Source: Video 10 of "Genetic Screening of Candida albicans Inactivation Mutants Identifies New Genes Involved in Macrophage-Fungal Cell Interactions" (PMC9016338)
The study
The authors screen a library of conditional mutants of the fungal pathogen Candida albicans for how they interact with cultured macrophages. They then delete selected genes and film the deletion strains with mouse or human macrophages.

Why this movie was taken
It follows one selected gene, the ortholog of S. cerevisiae OPY1, with human macrophages derived from blood monocytes. Two strains are mixed in the same well: wild-type Candida (CAI4) expressing RFP (red) and the opy1 null mutant expressing GFP (green). Macrophages carry no fluorescent label and are seen in bright field (grey). Single panel, bright field and fluorescence overlaid, widefield, 40X, 37 °C and 5% CO2. The recording lasts 4 h in 49 frames, which fits one frame every 5 min (the interval stated for the screen). No clock or scale bar is printed. The companion movies of the other mutant and of the two wild-type controls use the same colours, so the strain is known from the file number and caption.

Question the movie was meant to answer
Do human macrophages take up the red and green Candida cells alike, and how does uptake of each change over time?

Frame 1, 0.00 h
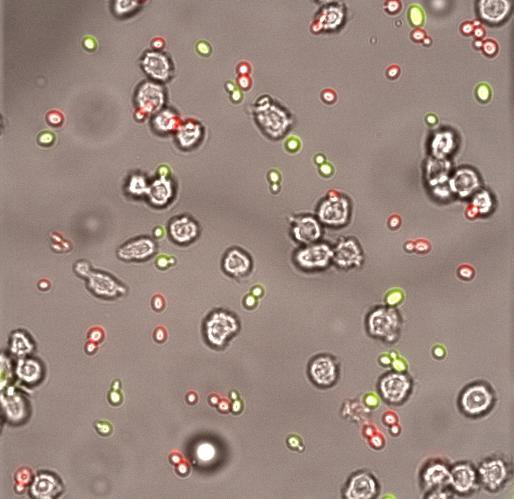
Human macrophages are meeting two Candida strains in one well, so both strains face the same phagocytes and uptake can be compared directly. The RFP cells are wild type. By its caption the GFP strain lacks OPY1, whose yeast ortholog encodes a PH-domain protein linked to plasma-membrane phosphoinositide signalling; but the identical recording is also deposited as the kre1 mutant movie, so the strain is uncertain, and "opy1" or "mutant" here follows the caption. In other work, macrophage receptors such as dectin-1 and the mannose receptor bind fungal wall glucan and mannan, actin drives a membrane cup around the cell, and the sealed phagosome acidifies. Candida can answer by forming hyphae, which 37 °C and CO2 favour. Losing OPY1 could alter the wall surface, growth or filamentation, and so change recognition or escape.

At this point the encounter has just begun. Both strains are still yeast, many carry buds, and no clear hyphae have formed, so the fungi have been dividing. Most of both populations lie free. The macrophages are mostly rounded, singly or in clusters, with ruffled edges on some and a few elongated, probably migrating, cells. Several already touch yeast: wild-type cells press against or overlap macrophages in the upper-left cluster, while mutant cells mostly sit at macrophage margins. This hints at an early wild-type lead, but widefield overlap cannot separate engulfed from attached yeast, and chance settling could explain it.

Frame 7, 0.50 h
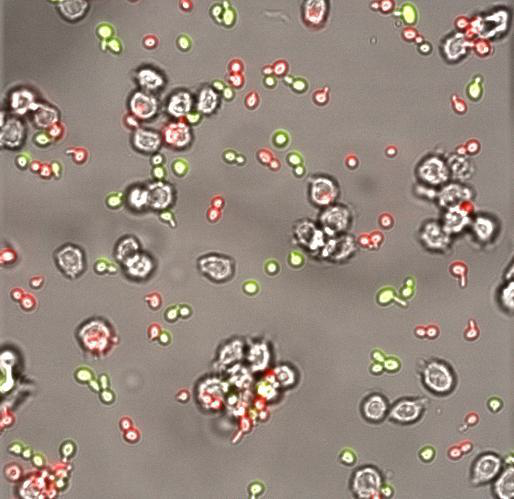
The human macrophages are now engulfing yeast, and so far they take mainly wild type. One lone macrophage on the left meets wild-type yeast at its edge by 0.08 h and has rounded up with RFP signal within its outline by 0.17 h. It keeps that signal to 0.50 h, which fits internalisation within minutes by an actin-driven cup. RFP also fills a macrophage in the upper-left cluster and another at the top edge. By contrast, two macrophages touching mutant cells on the right move off by 0.08 h and leave them behind, so contact did not lead to uptake there. GFP lying within the left-edge group suggests that some mutants are taken up.

Macrophages also converge on a pale, probably dying cell ringed by yeast of both strains and pile onto it by 0.50 h, perhaps following chemoattractants. Free cells of both strains have begun extending germ tubes, so losing OPY1 does not block the start of filamentation.

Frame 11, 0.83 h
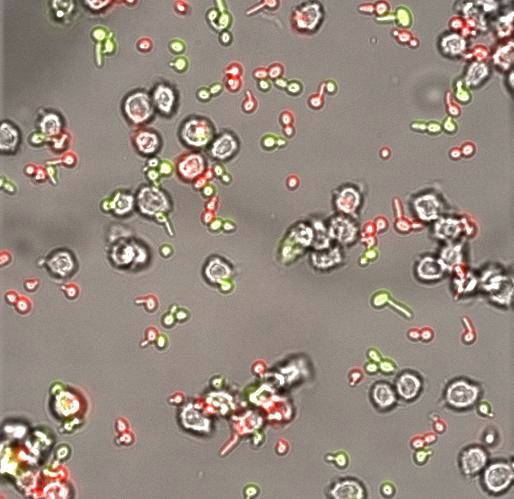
The human macrophages are now taking up the opy1 mutant as well, so the early preference for wild type is narrowing. At the lower edge of the central cluster, a macrophage meets a GFP cell by 0.58 h and holds it at its margin through 0.75 h. By 0.83 h GFP spreads within that macrophage's elongated outline, which fits engulfment within about 15 min of contact. In the upper-left group, a mutant wedged between two macrophages since 0.50 h seems to have entered the one already carrying RFP. The lone macrophage that took up wild type early has moved onto a mutant chain and now shows both signals. A first meal therefore does not stop further uptake, though widefield overlap cannot prove closure.

Contact still does not guarantee uptake: another macrophage has kept a mutant at its edge since 0.58 h. Meanwhile, free germ tubes of both strains lengthen, probably by actin-guided tip secretion, making later engulfment harder.

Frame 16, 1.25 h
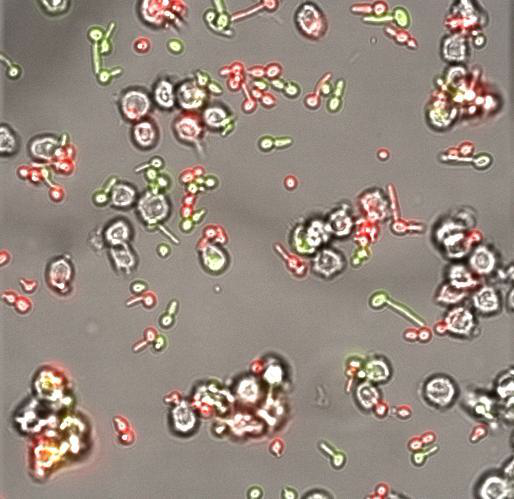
The macrophages are now engulfing both strains, with mutant uptake clearly possible but uneven. The macrophage noted earlier for only holding a mutant at its edge stretches toward it at 0.92 h, and by 1.00 h GFP lies within its rounded outline, so that contact was delayed uptake rather than refusal. It has since gathered wild-type cells at its rim. A pair at lower right reaches a mutant cluster by 0.92 h; one partner starts to cover it by 1.17 h, but at 1.25 h GFP lies only partly within its outline and other mutant cells are still outside, so this uptake is slow and unfinished. A macrophage at left reaches toward a wild-type cell, and RFP lies within its outline by about 1.17 h. Two upper-left macrophages still have mutants at their margins without clear internal GFP, perhaps because receptor engagement is too weak to close a cup.

Shape also matters: on the right, a macrophage covers a wild-type germ tube while the mother cell protrudes, suggesting incomplete engulfment. Loaded macrophages are merging into compact clumps holding both signals, where uptake cannot be counted. Free germ tubes of both strains keep lengthening.

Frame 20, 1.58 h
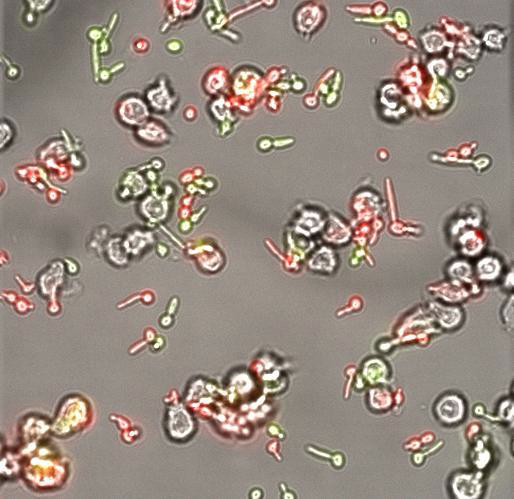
The human macrophages are still gaining both strains, but several captures of filaments stay partial. In the upper-left area, a macrophage previously bordered by an opy1 germ tube spreads onto it at 1.42 h and shows GFP within its outline by about 1.50 h; the tube is covered, yet the mother cell remains as a bead at its edge, so the cup has probably not closed. Another has migrated with a mutant still at its edge, so adhesion can persist without engulfment. Its neighbour moves into the mixed fungal group and carries strong RFP and GFP by 1.58 h, though overlap may exaggerate its load. The lone macrophage that took up a mutant now covers part of the wild-type germ tubes at its rim, so it carries both. In the lower-right pair, one macrophage retains GFP, now largely within a rounded outline, while its partner gains RFP.

Filaments complicate closure: a macrophage on the right stretches along a long mutant hypha and swings it round, leaving the mother cell outside. Likewise, the left macrophage I credited with wild-type uptake has a wild-type mother protruding from 1.33 h, so that engulfment was probably incomplete. Pulling probably uses actomyosin. Loaded clumps also loosen, so they are not fixed aggregates.

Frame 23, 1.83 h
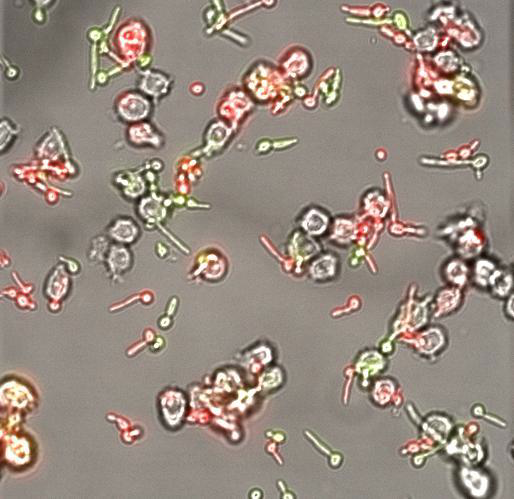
The human macrophages are now migrating to prey and hauling it in, and loaded cells keep hunting. The RFP-loaded macrophage from the top edge crawls to an opy1 hyphal chain by 1.75 h, a wild-type filament protruding from its edge and touching the chain first, so its own earlier cargo is not fully enclosed. On the way a lone wild-type yeast disappears at its position, probably engulfed, while a lone mutant yeast is pushed aside and ends up, still outside, between this macrophage and an unloaded one. That repeats the wild-type lead, but it is one encounter. Another macrophage, already carrying RFP, joins the upper-central group by 1.75 h and rounds up with stronger RFP by 1.83 h, which fits a further rapid wild-type uptake.

Beside it, a macrophage stretches toward a mixed fungal group, which it reaches and which compacts by 1.83 h, probably under actomyosin pulling.

Mutant hyphae remain difficult cargo. On the right, the long hypha's mother cell now lies between two macrophages, still apparently outside both. At lower right, a previously unloaded macrophage reaches a mixed pair without clear internal GFP, and a nearby mutant that touched a macrophage is left free.

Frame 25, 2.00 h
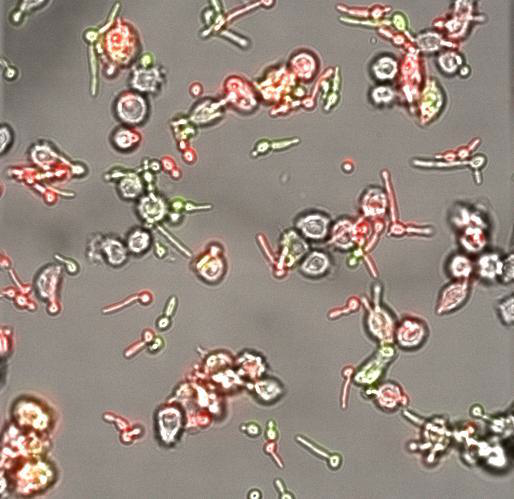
The human macrophages are now finishing some difficult captures, including an opy1 filament. The RFP-loaded macrophage at upper left advances over the mutant chain by 1.92 h, and by 2.00 h GFP speckles lie within its outline and the nearer germ-tube cell is gone. This fits engulfment within about 10 min, while the farther mutant, with its long hyphae, stays outside. On the right, a macrophage that had a wild-type filament at its edge rounds up around strong RFP, so that uptake is probably complete.

Other captures remain partial. The compacted mixed group is dragged toward the stretching macrophage but breaks apart, leaving a wild-type pair behind, probably because adhesion failed under actomyosin pulling. The left macrophage is held at both ends: a mutant germ-tube cell stays against one end and its wild-type mother cell protrudes from the other, so neither strain has been enclosed there. At lower right, a macrophage gathers its mixed prey into a knobby clump, with fungal ends apparently still outside. Contact strength and filament geometry thus seem to matter alongside genotype.

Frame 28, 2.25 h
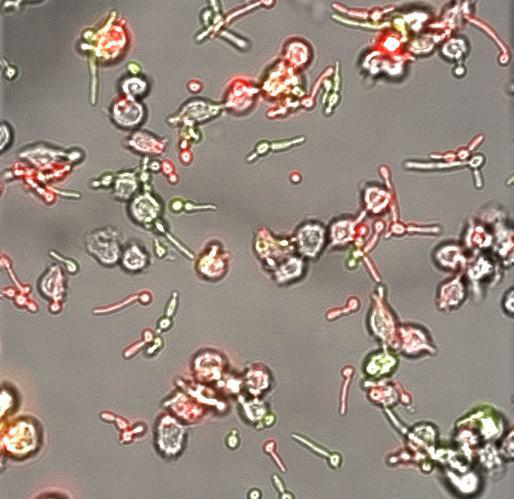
The human macrophages are now taking up more opy1 mutant cells, including difficult ones. On the right, the long hypha's mother cell is no longer exposed by 2.17 h. The GFP-loaded macrophage below has shortened and rounded over it, which fits engulfment, while the filament still seems to bridge to the macrophage above. One hypha may thus be held by two phagocytes, leaving neither phagosome cleanly sealed.

Below the central cluster, a macrophage reaches down to a mutant yeast lying near a wild-type germ tube by 2.17 h and still touches it at 2.25 h; the yeast hardly moves, so this is contact without capture so far. At lower right, a strongly GFP-loaded macrophage moves in, and a lone mutant disappears at its position by 2.17 h, either covered or engulfed. These cases weaken any simple wild-type preference.

Wild type is captured too: near the centre, a macrophage compacts around a mixed group and its wild-type filament. At upper right, macrophages collapse into a mixed clump, probably by actomyosin contraction, where uptake is uncountable.

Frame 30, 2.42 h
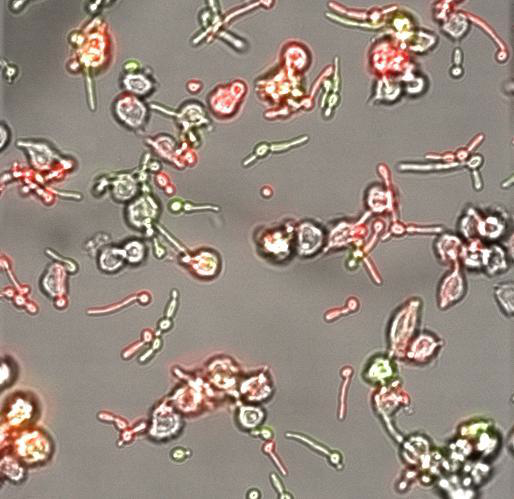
The human macrophages are consolidating what they hold but failing to secure some opy1 cells they touch. Below the central cluster, the macrophage touching a mutant yeast has drawn back from it by 2.33 h and at most borders it again at 2.42 h, so that was brief adhesion, not engulfment. At upper right, another macrophage moves away from a faint mutant pair. Weak receptor engagement could explain both, but two cases cannot establish an opy1 defect.

Near the centre, macrophages compact over their mixed prey into a rounded body, probably by actomyosin contraction. The GFP-loaded macrophage on the right keeps its signal. Its neighbour leaves a wild-type hyphal tip behind but stays elongated along its own RFP filament, suggesting cargo stiffness shapes the phagocyte.

Hunting continues: macrophages at upper left and below the central cluster newly reach wild-type cells. At upper left, a mutant hypha now bridges two macrophages, while the RFP-loaded one gains overlapping GFP but leaves its hypha protruding.

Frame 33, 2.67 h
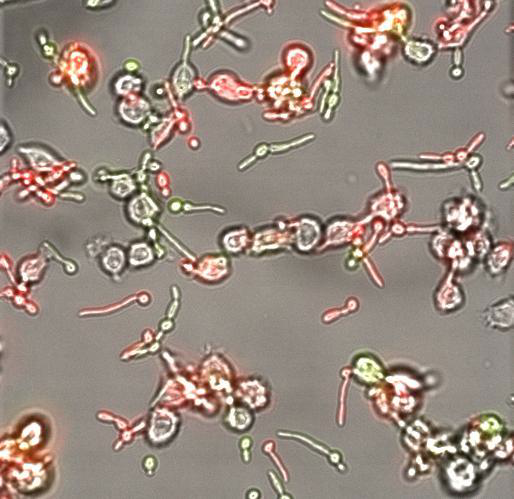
The human macrophages are still gripping filaments they mostly cannot enclose, but one long-delayed capture seems to succeed. The left macrophage, which had a wild-type mother cell protruding since 1.33 h, lengthens along the filament to 2.42 h, draws the mother cell up to its edge by 2.50 h and covers it by 2.58 h, while its mutant stays attached outside. In other work, macrophages fold long hyphae by actomyosin pulling, which can complete engulfment (PMC8053999); folding is a guess here.

The RFP-loaded macrophage at upper left shifts by 2.50 h and exposes a mutant cell at its edge, with a hypha still protruding opposite, so the overlapping GFP I noted at 2.42 h was at least partly attachment. Nearby, the bridging mutant hypha leaves one macrophage and swings round; the other lies stretched along it by 2.67 h.

At the centre, the compact macrophages spread back into a row, one elongated along filaments carrying both signals, so compaction was reversible. On the right, a spindle-shaped macrophage and its partner swing toward neighbours and bunch up by 2.67 h, while the GFP-loaded macrophage newly touches a wild-type germ tube. Below the central cluster, the mutant yeast is free again, so repeated contact there has not yielded uptake.

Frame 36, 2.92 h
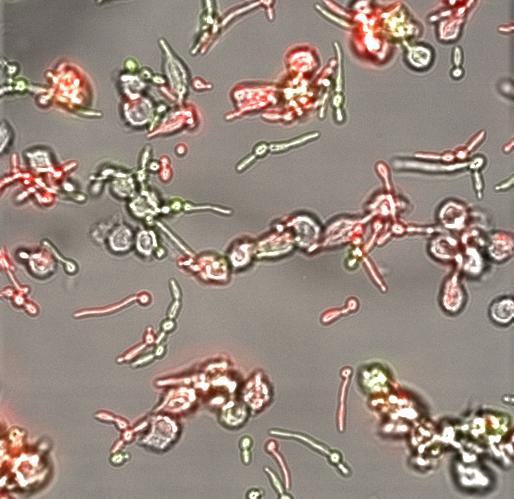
The human macrophages are pulling their catches together, while contact still fails to secure cells of either strain. The left macrophage has rounded up by 2.75 h with RFP gathered inside it, which fits complete uptake of the wild-type germ tube about 1.4 h after it was first seen half enclosed; its mutant remains outside. The GFP-loaded macrophage at lower right separates from the wild-type germ tube by 2.75 h and leaves it free, so failed capture is not peculiar to opy1. Its spindle-shaped neighbour swings out with a long process at 2.75 h, then folds back and packs into the clump by 2.92 h, probably through actomyosin contraction.

At upper centre, an RFP-carrying macrophage moves into the mixed clump, leaving a wild-type cell behind. To its left, another that was already RFP-loaded stays stretched against neighbouring wild-type cells, so further uptake there cannot be told from its old load.

Mutants are mainly being held. At upper left, a mutant yeast still perches on an unloaded macrophage, outside it. Below the lower central group, a macrophage touches a mutant yeast by 2.75 h, and the yeast ends up against wild-type filaments. A mid-left macrophage newly reaches a mutant mother cell, whose hypha remains exposed, and the upper-left macrophage stays tethered to its mutant chain.

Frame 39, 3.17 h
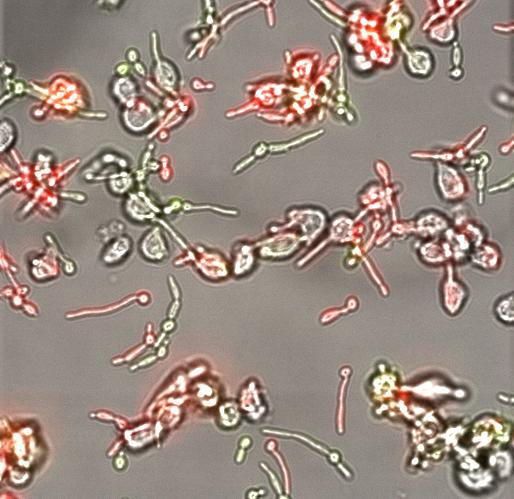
The human macrophages are still reaching new prey, but the filaments keep defeating complete engulfment. On the right, a faintly RFP-carrying macrophage leaves the clump by 3.08 h and by 3.17 h touches a wild-type filament lying beside an opy1 cell. The mutant's long hypha disappears before this contact, so it probably tilted out of focus rather than being eaten. At lower centre, a macrophage advances over the junction of wild-type filaments, leaving their tips exposed and the neighbouring mutant yeast free. That again favours wild type, in one encounter.

In the central row, a stretched macrophage rounds up and exposes a wild-type filament, so it had been spread along the hypha without sealing it inside, probably because its membrane could not close around so long a cell. The spindle macrophage at lower right swings out again, so its packing was reversible too. Free hyphae of both strains keep elongating, so many targets are still becoming longer.

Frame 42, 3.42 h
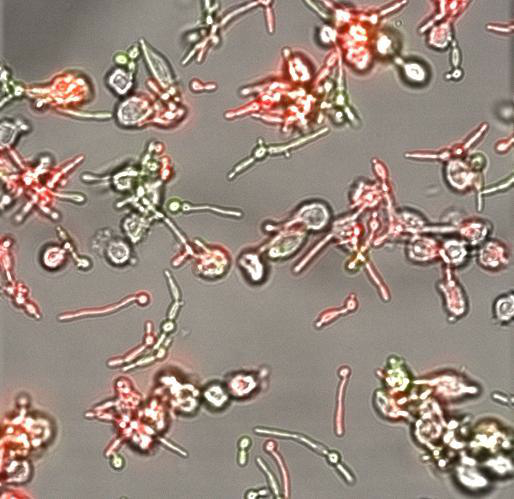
The human macrophages are gripping hyphae at their junctions and contracting around them, which gathers prey without enclosing it. At lower centre, the stretched macrophages keep their arched shape through 3.25 h. By 3.33 h they draw into knots around the wild-type filaments, while an RFP-carrying lobe swings outward. Tips radiate from the clump and another filament is exposed by 3.42 h, as if actomyosin shortens the phagocytes but cannot bend or swallow stiff hyphae. The neighbouring opy1 yeast stays outside.

On the right, the faintly RFP-carrying macrophage shifts from the wild-type filament onto the mutant beside it, rounding against its GFP mother cell by 3.42 h with the hypha still protruding. Contact thus gives no clear wild-type preference here. Mid-left, macrophages bunch up and a gap opens beside the mutant mother cell reached earlier, so that contact was probably adhesion only. At upper left, another macrophage packs against wild-type filaments while a mutant hypha from the loaded neighbour now reaches it, perhaps creating another shared capture.

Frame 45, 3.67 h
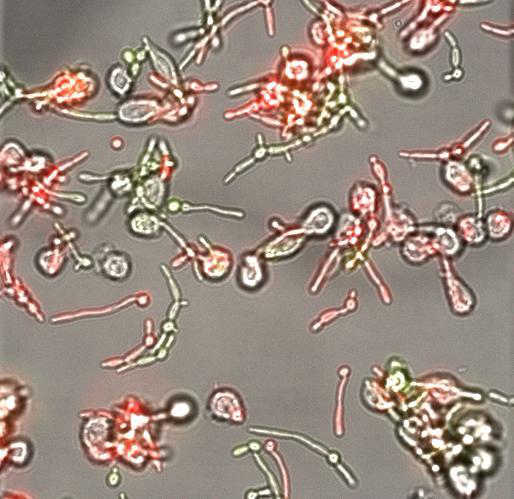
The human macrophages are rearranging around filaments they still cannot seal in, and one lets go of a mutant while keeping wild type. At upper right, an RFP-carrying macrophage touching an opy1 chain parts from it by 3.50 h and by 3.67 h lies along wild-type filaments, leaving the chain free. This is one more encounter favouring wild type. A round wild-type yeast that had been resting among filaments at mid-left drifts off by 3.58 h; it has stayed free, round and unfilamented since early in the recording, so being small and wild type does not guarantee capture.

At lower centre, macrophages contract round the wild-type filaments. One RFP-loaded cell leaves rounded, suggesting complete uptake, while the clump shortens away from the mutant yeast, still outside. On the right, a macrophage hanging from the row gathers its body again at one end behind a thin neck, probably by actomyosin contraction along a hypha.

Mid-left, an unlabelled macrophage spreads toward a mutant filament by 3.58 h but rounds back without GFP, a probe rather than engulfment. The mutant hypha on the right now reaches the macrophage row, perhaps sharing attachment again.

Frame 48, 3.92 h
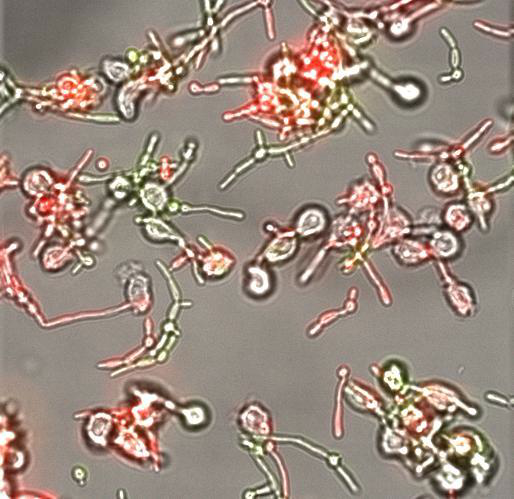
The human macrophages are still hunting near the end of the recording, but mostly reach filaments now too long to seal in. The mid-left macrophage that only probed a mutant filament crawls to a wild-type one by 3.75 h. By 3.92 h the mother cell lies within its outline, with RFP at its rear and the long hypha outside: a quick, partial capture, and one more encounter favouring wild type.

The rounded RFP-loaded macrophage at lower centre moves on to an opy1 hypha by 3.75 h and settles where mutant and wild-type filaments meet, without clear internal GFP. On the right, an RFP-carrying macrophage climbs the mutant hypha to its branch point, leaving the tip protruding. At lower right, another stretches out to a wild-type filament.

The lower-centre mutant yeast drifts away uneaten despite its small size, and the lone round wild-type yeast at mid-left also drifts uneaten. Shape and genotype alone therefore cannot explain failed uptake; too little contact is the simplest reason, and weak receptor binding remains possible. Overall, both strains are caught and both escape; any wild-type preference is modest and uncounted here.

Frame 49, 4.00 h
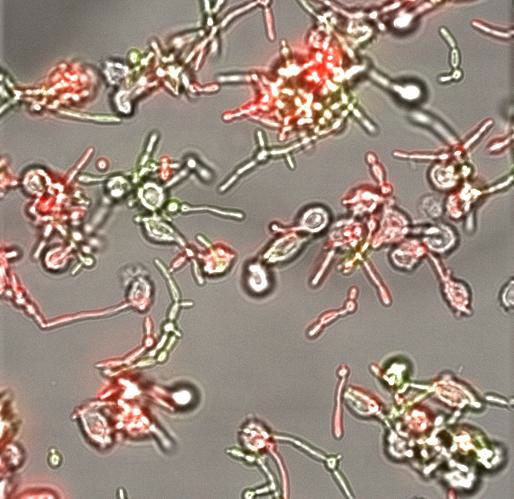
The human macrophages end the recording still contracting, spreading and touching new prey, so the standoff is active rather than exhausted. At lower left, a round macrophage in the RFP-loaded clump spreads out broadly, while the clump advances and its upper side now meets the tips of neighbouring wild-type and opy1 filaments. This is new contact with both strains, not uptake. At lower right, a macrophage stretches outward and reaches a filament that was free, probably a mutant.

At upper left, an elongated macrophage shortens, and the mixed fungal group reaches a nearby wild-type cell, perhaps pulled by actomyosin. On the right, the RFP-carrying macrophages bunch at the mutant branch point, with hyphae still outside.

The partial wild-type capture at mid-left is unchanged, and the small mutant yeast drifts on uneaten. Both strains are therefore taken up early, but late captures mostly stall on hyphae. Apparent wild-type preference remains unproven without counts.

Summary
Human macrophages engulf small, newly germinating Candida of both strains, then increasingly stall as the fungi outgrow them. At 0.00 h both strains are mostly free yeast, many budding. RFP appears within a macrophage outline by 0.17 h, and wild type dominates early uptake to 0.50 h. From 0.75 to 2.25 h macrophages also take up mutant (GFP) cells, some within about 15 min of contact and others only after long adhesion. Free cells of both strains form germ tubes by 0.50 h and long hyphae by 2.42 h, so this deletion blocks neither germination nor elongation. Loaded macrophages keep migrating and catching prey. After about 2.4 h they mostly grip, stretch along or contract around hyphae, probably using actomyosin, while tips stay outside; stiffness and length probably prevent closure of the actin-driven cup. Stalling is not always final: one macrophage with a wild-type mother cell protruding since 1.33 h draws it in by 2.58 h and rounds up by 2.75 h. By 4.00 h macrophages and fungi form mixed clumps with protruding filaments, and macrophages are still active.

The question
The movie answers this partly. Macrophages take up both strains. RFP cells seem favoured first (0.08–0.50 h), when two macrophages left contacted mutants behind; GFP uptake follows at 0.83–1.00 h, 1.42 h and 2.00 h. From 2.42 h, new captures of either strain are mostly attachment or partial engulfment, with a quick but incomplete wild-type capture at 3.75–3.92 h. Contact also fails for both strains: a mutant yeast at 2.33–2.67 h, a wild-type germ tube at 2.75 h and a mutant chain at 3.50 h.

Two checks limit the reading. In the companion recording where both strains are wild type, macrophages carrying RFP also looked more numerous than those carrying GFP (about 8 against 4 outside clumps at 1.25 h, by eye in one field), so the early lead could come from the reporters or chance rather than the deletion. And this recording is identical, frame for frame, to the one deposited for kre1, so the GFP strain could be either mutant. A mutant-specific preference is therefore unproven; widefield overlap also cannot separate engulfed from attached cells, especially in clumps.

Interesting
1. GFP weakens steadily, so free mutant hyphae are nearly unlabelled by 3.17–4.00 h while RFP stays level. Wild-type cells carrying GFP fade the same way: mean GFP signal falls about 38% here and 43% there over 4 h. The fading therefore belongs to the reporter or the imaging, not to the deletion, and late GFP uptake is probably undercounted. Confidence in the fading is high; bleaching, dilution by growth and lower expression remain unseparated. Swapping the reporters, and imaging Candida alone at several light doses, would separate them; acid-stable tags would test phagosomal quenching.

2. Several macrophages hold one hypha or mixed group, as with the bridging mutant hyphae at 2.25–2.42 h. Shared cargo may leave phagosomes unsealed, or may help restrain fungi too long for one phagocyte. Single macrophages can fold and finish long hyphae in other work (PMC8053999), as the delayed capture at 2.58–2.75 h may show. Confidence is moderate for sharing, low for function. Use confocal membrane and actin markers with an outside-only wall stain, and measure hyphal growth by number of attached macrophages.

3. A few yeast never filament and are never eaten, in both strains: a budded mutant yeast near the lower-centre clump, seen from 2.00 h, and a round wild-type yeast that drifts free from 0.67 to 4.00 h without visible growth. Unfilamented GFP wild-type yeast also persist in the control, so this is not a mutant trait. They may be dormant or damaged, or simply rarely met. Confidence is moderate that both strains show it, low for the cause. Stain viability and exposed glucan, and compare yeast-form cells of both strains.

